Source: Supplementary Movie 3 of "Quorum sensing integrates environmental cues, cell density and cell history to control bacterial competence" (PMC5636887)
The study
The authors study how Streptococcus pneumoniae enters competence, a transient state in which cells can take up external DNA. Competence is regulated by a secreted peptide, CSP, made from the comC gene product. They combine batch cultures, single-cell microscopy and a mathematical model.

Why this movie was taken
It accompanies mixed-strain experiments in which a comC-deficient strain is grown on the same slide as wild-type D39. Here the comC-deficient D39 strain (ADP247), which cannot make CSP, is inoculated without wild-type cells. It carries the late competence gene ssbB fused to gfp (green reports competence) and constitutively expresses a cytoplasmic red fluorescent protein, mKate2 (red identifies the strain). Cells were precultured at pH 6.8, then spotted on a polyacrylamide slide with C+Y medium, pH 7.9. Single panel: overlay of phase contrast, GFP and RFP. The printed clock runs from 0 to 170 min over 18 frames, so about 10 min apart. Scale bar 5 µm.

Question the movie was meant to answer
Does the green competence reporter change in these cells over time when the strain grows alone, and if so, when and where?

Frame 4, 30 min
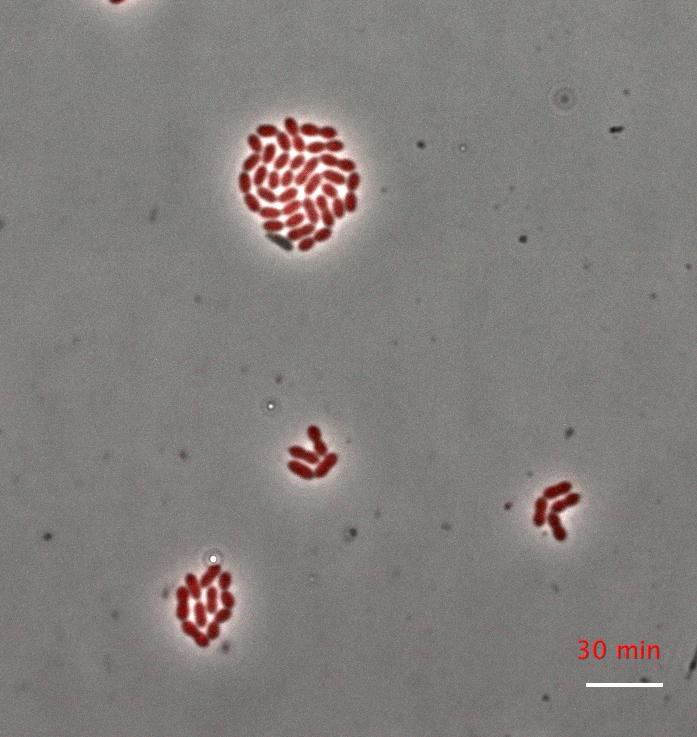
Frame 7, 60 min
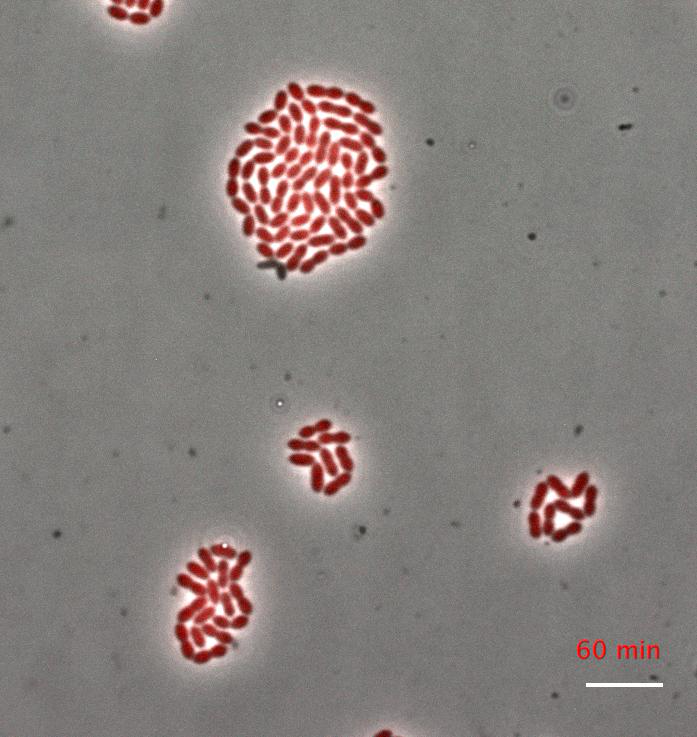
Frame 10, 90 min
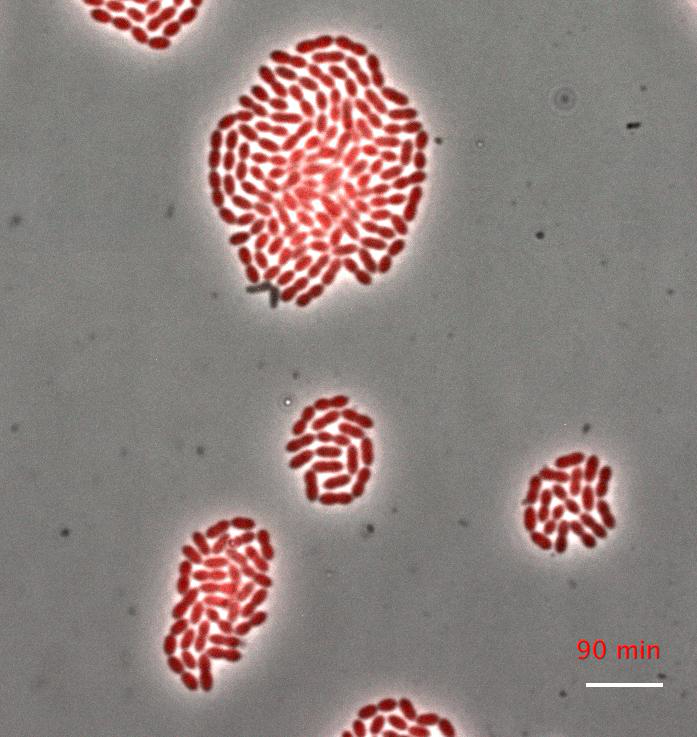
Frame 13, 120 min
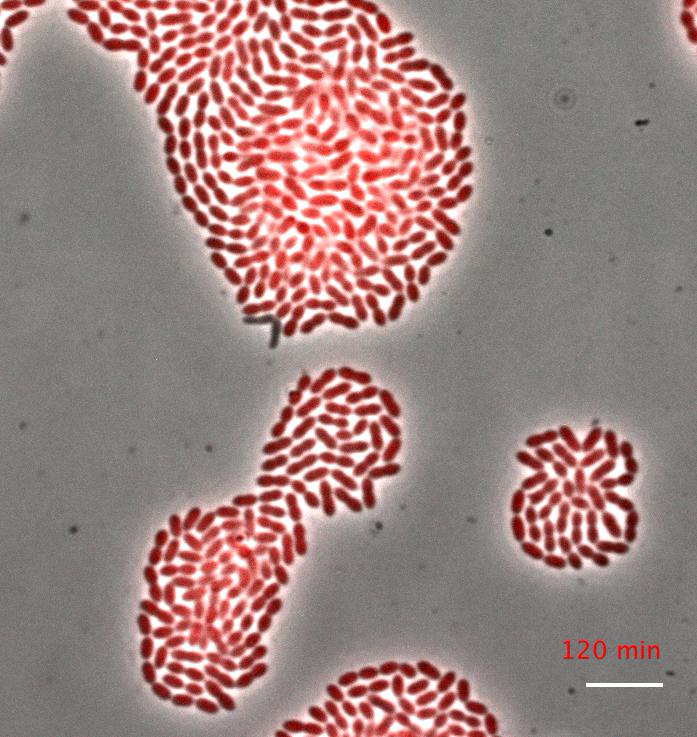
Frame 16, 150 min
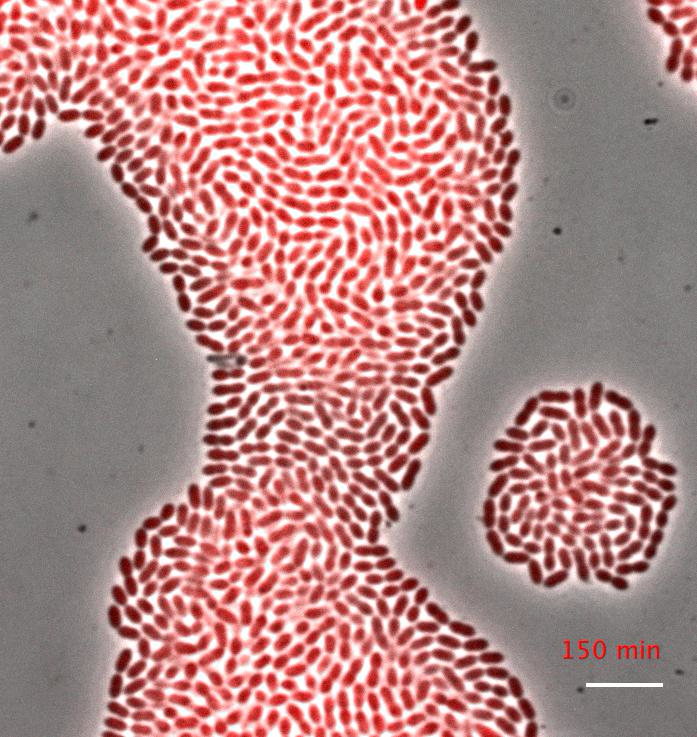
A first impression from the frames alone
An unlabelled slender cell starts lengthening late and grows much more slowly than the pneumococci around it. Seen: the body is short, tapered and unchanged for about 40 min, then opens into a V. By the notes' measurements it lengthens from about 2.1 to 4.3 µm by 130 min, and both arms extend. One arm points into open medium, where neighbours cannot stretch it. It never gains visible mKate2 or SsbB-GFP, and its arms look thinner than the tagged cells. Inference: it is probably alive, with a lag before slow growth and no clear completed division. It could be a pneumococcus that lost the marker and has a division or envelope defect, or another bacterium. Two apposed halves opening out may explain part of the early change.

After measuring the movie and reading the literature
One thin, unlabelled rod grows slowly among pneumococci
In one movie, a single thin bacterium without the red label, at the edge of a colony, bends open at its middle and then about doubles in length, taking almost three times as long to double as the labelled colonies around it; what it is was not tested, but a stray bacterium of another kind is the likeliest guess.

Identity and viability could not be tested: there is one body, no stain and no raw channel. What follows separates what is seen from what is guessed.

Seen: one unlabelled body lies at the lower rim of the large colony, against 31 labelled segments in the first frame and 446 in frame 13. It starts about 1.9 µm long. Between 40 and 50 min it bends at mid-length, from 173° to 117°. Both arms then lengthen: total length goes from 2.26 µm at 50 min to 4.20 µm at 130 min and area from 0.82 to 1.58 µm² (40-130 min). A second trace agrees. One arm points into open medium, so neighbours are not pulling it.

Unfolding does not explain this. Before opening, the body is already full length and one width thick, and it grows 1.9-fold afterwards. Debris in Movie 4 stays constant.

Length doubles in 83-86 min and area in 100 min; four of four tagged microcolonies double in 29-32 min. The lag is not established, since frames 3-14 fit one exponential and frames 1-2 are affected by contact.

Several measurements cut against a simple reading. The left arm has a mid-arm brightening as large as the division dips of tagged cells, so an early septum is possible. The body is thin by half-maximum width, but overlaps tagged cells by area over length. Its red is mostly bleed from neighbours, yet slightly above matched medium in most bins, while debris mostly matches its surroundings. So it has little or no label, not proven zero.

Inferred: a stray slow-growing rod of another species is my best explanation, at about 50%. The hinge recalls V-snapping in Actinobacteria (PMC4999543), but tagged chains also lie in Vs, colony pressure could have opened it, and 10 min sampling cannot show snapping. A pneumococcus with little or no label and slow growth or faulty division stands at about 33%; known elongated mutants are irregular and burst (PMC3983041). A damaged cell recovering is about 12%.

In Movie 4, the same strain alone, the search that finds this body finds none at the colony in 7 of 7 frames. None was seen by eye in sampled frames of Movies 1, 2 and 5, where the red test does not apply.

The paper does not mention the body; Fig. 3 shows another field and Supplementary Fig. 4 plots only green. Its conclusion is unaffected. A single, probably ordinary event earns low interest. Plating the inoculum, a species probe or a wall label would settle it.

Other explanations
1. Pneumococcus with little or no mKate2 and slow growth or a division defect: about 33%. For: it starts in the colony rim; septum-like brightening in the left arm; width overlap by one measure; possible trace of red; elongated septation-defective pneumococci exist (PMC3983041). Against: mKate2 is chromosomal at cep, so loss, slow growth and shape must coincide in 1 cell; gpsB cells have irregular width and burst, this one is smooth.
2. Damaged pneumococcus resuming growth after the pH 6.8 preculture: about 12%. For: paler in phase (minimum about 45-59 against 7-23), flat early length. Against: clear mKate2 does not reappear during 90 min of growth; a lag is not established.
3. Dead body or debris unfolding, stretched or tilting into focus: about 4%. For: paleness. Against: two folded arms would be about half as long and twice as wide in f5, but it is 1.9 µm by about 0.5 µm; length grows 1.9-fold after opening; area grows; the free arm lengthens; Movie 4 debris is constant.
4. Tracing or display artefact: about 1%. Two tracing methods agree and growth is visible by eye.

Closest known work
Nearest opened: PMC4999543, fast hinged daughter separation giving V-shaped Corynebacterium and Mycobacterium rods; S. mutans and L. lactis separate gradually. Same: mid-length hinge, two straight arms. Differs: known species, millisecond imaging, septa shown. Left as new: only that 1 such unidentified body sits in this pneumococcal movie.
PMC3983041 (opened): gpsB-deleted pneumococci elongate with hampered septation. Same: elongation with little constriction. Differs: mutant population, irregular width, bursting.
PMC11481917 (opened): pneumococcal midcell elongation; background only.
PMC8594916, PMC8262863 (search results only, not opened): apical growth of C. glutamicum; the first reports asymptotically linear growth, whereas this trace fits exponential better (f3-14), a small point against that comparison over a two-fold range.
Searches in checks returned no such case.

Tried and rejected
Unfolding of two apposed halves as the source of length: rejected (full length and single width before opening). A firm 40 min lag: not upheld. "No constriction": withdrawn for the left arm after a check. "Zero mKate2": narrowed to little or none. A check's length fits: discarded, mask broke in f10; redone in a check. The tracker in a check failed its positive control; replaced by the count in a check, which passes. A dark slender object at the right edge drifts out of view by about frame 8 without visible growth. Naming a species: not possible.

